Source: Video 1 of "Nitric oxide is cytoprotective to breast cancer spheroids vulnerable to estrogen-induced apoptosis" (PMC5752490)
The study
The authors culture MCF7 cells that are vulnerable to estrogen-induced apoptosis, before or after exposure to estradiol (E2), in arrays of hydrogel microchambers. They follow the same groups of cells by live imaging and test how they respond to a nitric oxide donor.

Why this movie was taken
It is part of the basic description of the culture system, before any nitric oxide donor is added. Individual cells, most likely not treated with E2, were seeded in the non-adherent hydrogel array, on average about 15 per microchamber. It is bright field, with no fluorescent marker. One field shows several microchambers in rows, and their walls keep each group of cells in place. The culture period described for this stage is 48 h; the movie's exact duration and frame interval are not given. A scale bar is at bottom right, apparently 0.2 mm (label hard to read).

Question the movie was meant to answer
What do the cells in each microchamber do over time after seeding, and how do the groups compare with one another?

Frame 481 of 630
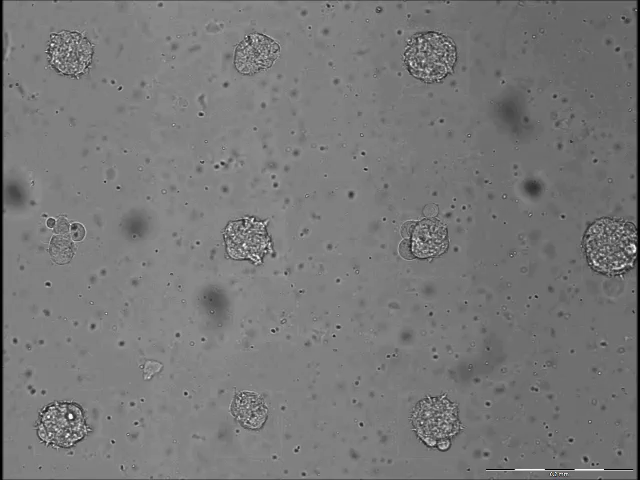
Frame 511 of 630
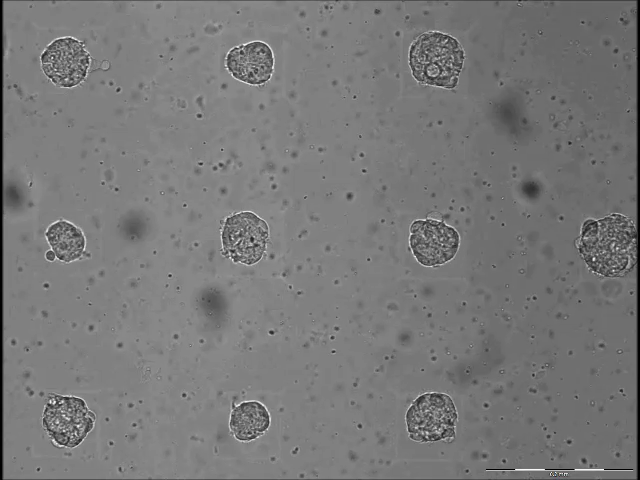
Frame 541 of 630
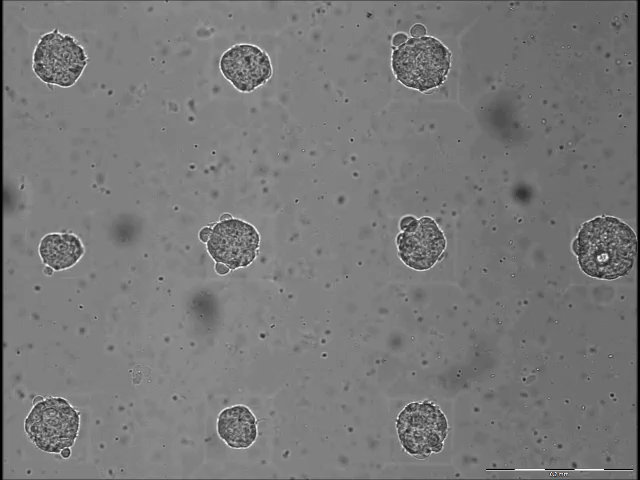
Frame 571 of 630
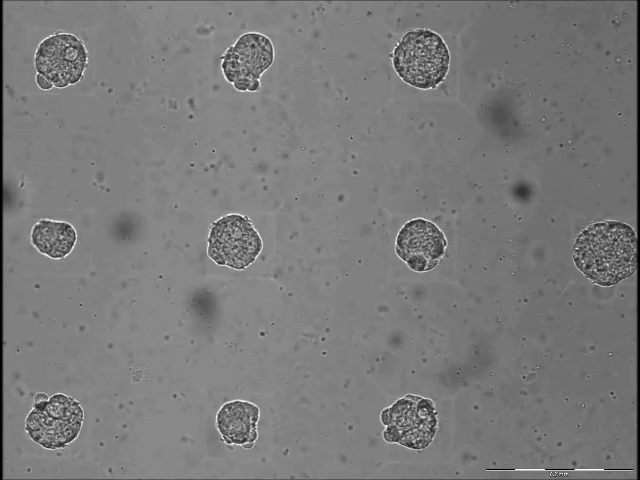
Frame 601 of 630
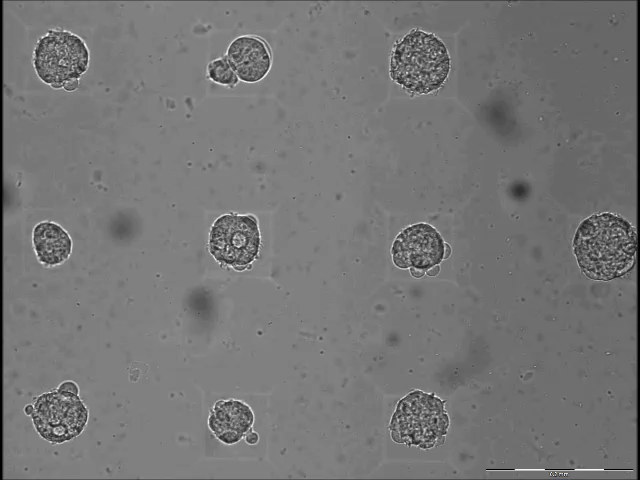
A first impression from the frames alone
A compact MCF7 group divides into a large smooth sphere and a smaller granular cluster. Seen: the group is a near-round mass at 541, bean-shaped with a lobe and small basal bodies at 571, and two rounded parts pressed together along a broad face at 601. The larger part is smooth with a thin clear crescent at its edge, and the smaller part is granular. Known: a cohesive aggregate under surface tension should round into one body, so late splitting is not expected from simple compaction. Inference: the parts may differ in adhesion or tension (sorting), one part may be swelling with fluid, or the granular part may be dying and being extruded as a block. Re-joining of two parts, or tumbling of a body that was already bilobed, would look similar. The same group had also opened from one mass into a chain around 189 to 275, so it may be weakly cohesive throughout.

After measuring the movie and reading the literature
A round tumour cell ball becomes two-lobed late
One of ten small clumps of breast cancer cells, after looking like a single round ball, appeared in the movie's last two images as a large ball with a smaller attached lobe, as that same clump had done once before and then reversed.

What cannot be tested comes first. This is a single-plane, unlabelled movie that ends at the claimed event, so the cause, the three-dimensional separation and the fate of the lobes are open. The one available test against tumbling, by size, failed to exclude it.

Ten groups of MCF7 cells, most likely untreated, gather and grow in separate non-adherent chambers. The file holds only 21 distinct images, each held for 30 frames. In 1 of 10 groups, upper middle, a rounded mass at 511 and 541 becomes several-lobed at 571 and two-lobed at 601: a body about 57 um across and a lobe of about 36 um joined by a neck of about 27 um. Aspect ratio rises from 1.11 to 1.53; the eight other groups wholly in view end at 1.04 to 1.21. Solidity with the halo included does not single the group out. The lobes remain joined, so "divides" is too strong. The smooth-versus-granular contrast is not confirmed: overall grey variation is within that of equal discs in the large lobe, although the small lobe is coarser and slightly darker. The thin crescent is real and unexplained.

The first reader thought late splitting unexpected. In this group it has precedent: one mass at 151 opened into a sphere plus chain at 211 to 271, closed by 361, lobed again at 421 and was compact by 481. By eye, 5 of 10 groups had a multicellular lobe or arm at some point and were compact later, but only this group clearly re-opened from a compact mass with a large lobe. The suggestion that it is weakly cohesive throughout is therefore the best supported part; the mechanism behind it is inference. Swelling is unlikely: estimated volume is 129,000 um3 at 541 and 123,000 at 601, although the 571 estimate (171,000) shows how rough the sphere model is.

Tumbling stays possible, but no seam is visible at 511 or 541. Focus and field position changed around 511 to 541, so disturbance may contribute. A dying block cannot be excluded: one of ten estradiol-treated groups looks like a round body with a rounded-cell cluster, though no compact sphere split there.

The paper's text does not mention lobing; Figure 2A shows a lobed untreated group at 28 h that is round at 44 h. PMC6023212 already notes clusters detaching from and joining individual spheroids in microwells. What is left is one late, unfinished example.

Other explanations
1. Tumbling of a body already two-lobed at 541: about 17%. The size test I ran to exclude it failed to: 541 widths (59 to 71 um) and area (3091 um2) lie between the large lobe alone (2580 um2) and the whole body at 601 (3607 um2). Against: no seam or second outline at 511 or 541, and 571 is a broad-joined, several-lobed shape unlike 601 turned.
2. Disturbance by refocusing, medium exchange or plate movement: about 8%. For: focus change and field jump at 511 to 541 and unequal shifts up to 601. Against: 9 of 10 groups show no large lobe.
3. A dying part pushed out as a block: about 8%. For: small lobe slightly darker and coarser; one E2-treated group has a similar round body plus rounded-cell cluster. Against: no fragmentation or shed debris here; the paper shows little Annexin V or caspase signal in non-treated 3-day spheroids, although about 16% of them were Annexin-positive as read from the bar in Figure 4B. No marker in this movie.
4. Lasting sorting by adhesion or tension: about 6%. Untested; texture contrast weak.
5. Fluid swelling of the large part: about 1%. The large lobe at 601 is smaller than the whole at 541 and the paper reports no cavities.

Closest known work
Nearest opened: PMC6023212 (keyword passages), automated imaging of aggregation in agarose microwells; says abrupt circularity changes of individual spheroids come mainly from segmentation errors or from cells and cell clusters attaching to, detaching from or integrating into the main spheroid. Same: clusters joining and leaving individual aggregates in non-adherent wells. Differs: 16 h movies, no attention to late splitting of a compact body. Left as new: one late large-lobe event in an untreated MCF7 spheroid.
PMC7432950 (keyword passages): MCF7 spheroid development; compaction, bridges, detachment of outer cells after NAC treatment; no splitting of a compact spheroid in passages read.
PMC12609690 (keyword passages): MCF7 spheroids in hydrogel array; nothing on splitting in passages read.
PMC6137025 and PMC5338862 (not opened, search openings only): multicellular detachment in ovarian cancer; coalescence of aggregates in Matrigel.

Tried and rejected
Texture-based segmentation with wide closing filled the neck and hid the event; its late solidity values were not used. Bright-halo segmentation failed on open halos. Watershed did not split the lobes; the shortest neck chord was used. A width test meant to exclude tumbling did not. The smooth/granular contrast failed against same-size discs. Frame interval could not be fixed: Figure 2A times are multiples of 4 h but no panel was matched to the movie. My first draft implied that neighbours open and close like this group; the montage supports closing in four neighbours, not clear re-opening from a compact ball. Lobe counts are by eye, by one observer, not blinded. Ten literature searches found no direct match.

